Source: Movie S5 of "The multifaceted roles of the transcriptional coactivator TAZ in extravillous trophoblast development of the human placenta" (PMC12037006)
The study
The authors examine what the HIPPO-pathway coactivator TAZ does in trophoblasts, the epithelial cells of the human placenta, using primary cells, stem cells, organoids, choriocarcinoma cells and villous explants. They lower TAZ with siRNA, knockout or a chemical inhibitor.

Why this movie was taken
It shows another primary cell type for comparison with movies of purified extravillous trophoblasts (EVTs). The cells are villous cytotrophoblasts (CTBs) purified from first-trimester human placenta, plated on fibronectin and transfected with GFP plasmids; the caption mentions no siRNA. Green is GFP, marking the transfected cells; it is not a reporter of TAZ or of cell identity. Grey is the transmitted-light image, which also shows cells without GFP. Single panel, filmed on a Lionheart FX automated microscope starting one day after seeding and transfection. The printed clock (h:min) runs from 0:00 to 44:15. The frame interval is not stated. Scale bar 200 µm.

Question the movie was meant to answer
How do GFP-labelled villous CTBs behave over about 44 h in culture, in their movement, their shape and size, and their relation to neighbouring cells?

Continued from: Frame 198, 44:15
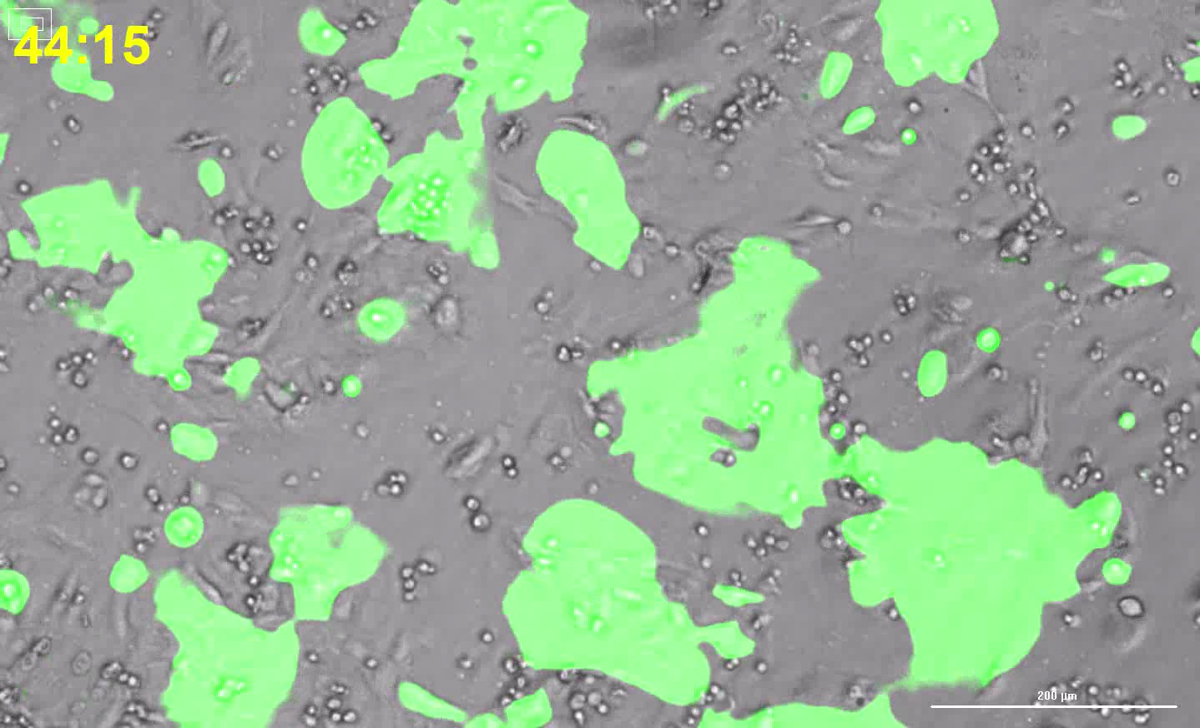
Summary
Villous cytotrophoblasts normally renew the syncytiotrophoblast by fusing into it. Here, isolated on fibronectin, they first sort by attachment. From 0:00 to about 18:00 most labelled cells stay within a cell diameter of where they began, remodelling their outlines, while some detach or fade and others gain GFP. Contacts form and break; the far-left pair touches from about 9:45, parts by 20:15 and re-meets by 24:45.

Flat labelled areas begin to appear at the top edge from 15:45. By 19:30 the lower-left cell, about 50 µm wide, becomes continuous with a territory of 130 µm, then 145 µm, nearly a fivefold area gain in 45 min, most easily explained by fusion with flat unlabelled partners. Similar territories appear at the top by 26:15–27:00, at lower right from 24:45, at far left by 33:00–34:30 and centrally by about 42:00, the last reaching about 235 µm. Several filled over hours, so ongoing GFP synthesis probably contributes. Labelled area grows from about 3% of the field at 12:00 to 28% at 44:15. Loss continues: an upper-centre round cell parts by 39:00 and a flat lower-left territory collapses between 42:00 and 43:30.

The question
The movie answers this partly. Movement is clear: labelled CTBs are largely stationary, moving typically less than 10 µm in six hours over the first 18 h. Shape and size are also clear: compact cells, mostly 15–30 µm, dominate at 0:00, whereas broad flat territories of 100–235 µm dominate labelled area at 34:30 and 44:15, beside persistent small oval cells. Neighbour relations are less certain. Contacts can be reversible (13:30–18:00, 20:15–24:00) or precede apparent merging (31:30–34:30). Fusion is the likeliest explanation for the abrupt steps by 19:30 and 33:45, but without membrane or nuclear markers, spreading, overlap and late expression remain possible. In the companion movie of control-siRNA EVTs, GFP-labelled cells stay single or in small groups and often elongate, and labelled area stays near 1% of the field. This supports a villous CTB behaviour, though those cells also received siRNA and few were labelled.

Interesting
First, territories enlarge in two ways: abruptly (by 19:30, 33:45) or by brightening over hours. At lower right the slow kind starts as a bright compact cell fades between 23:15 and 24:00, before haze fills about 100 µm at 24:45. This looks like GFP diluted by fusion into a large unlabelled partner and then replenished. I am moderately confident; death of that cell over a late-expressing syncytium would look similar. Mixing CTBs carrying two colours, with membrane and nuclear markers and imaging every few minutes, would test it.

Second, isolated oval cells persist to 44:15 near large territories, two at left recognisable in place since about 12:00. They may lack fusion competence, or simply lack suitable contacts. The persistence is clear, the cause unknown. Fixing after filming and staining for GCM1, syncytins, hCG and HLA-G, then relating these to contact history, would help.

Third, contact alone does not predict fusion. The far-left pair touches for about nine hours, separates for about five, and merges only some seven hours after re-meeting, whereas the abrupt gains are largely into flat unlabelled territory. A partner's state, perhaps flattening or existing syncytial identity, may matter more than contact time. This is tentative, resting on few cases and saturated signal. Live E-cadherin imaging and micropatterned pairs of compact or pre-fused partners could test it.

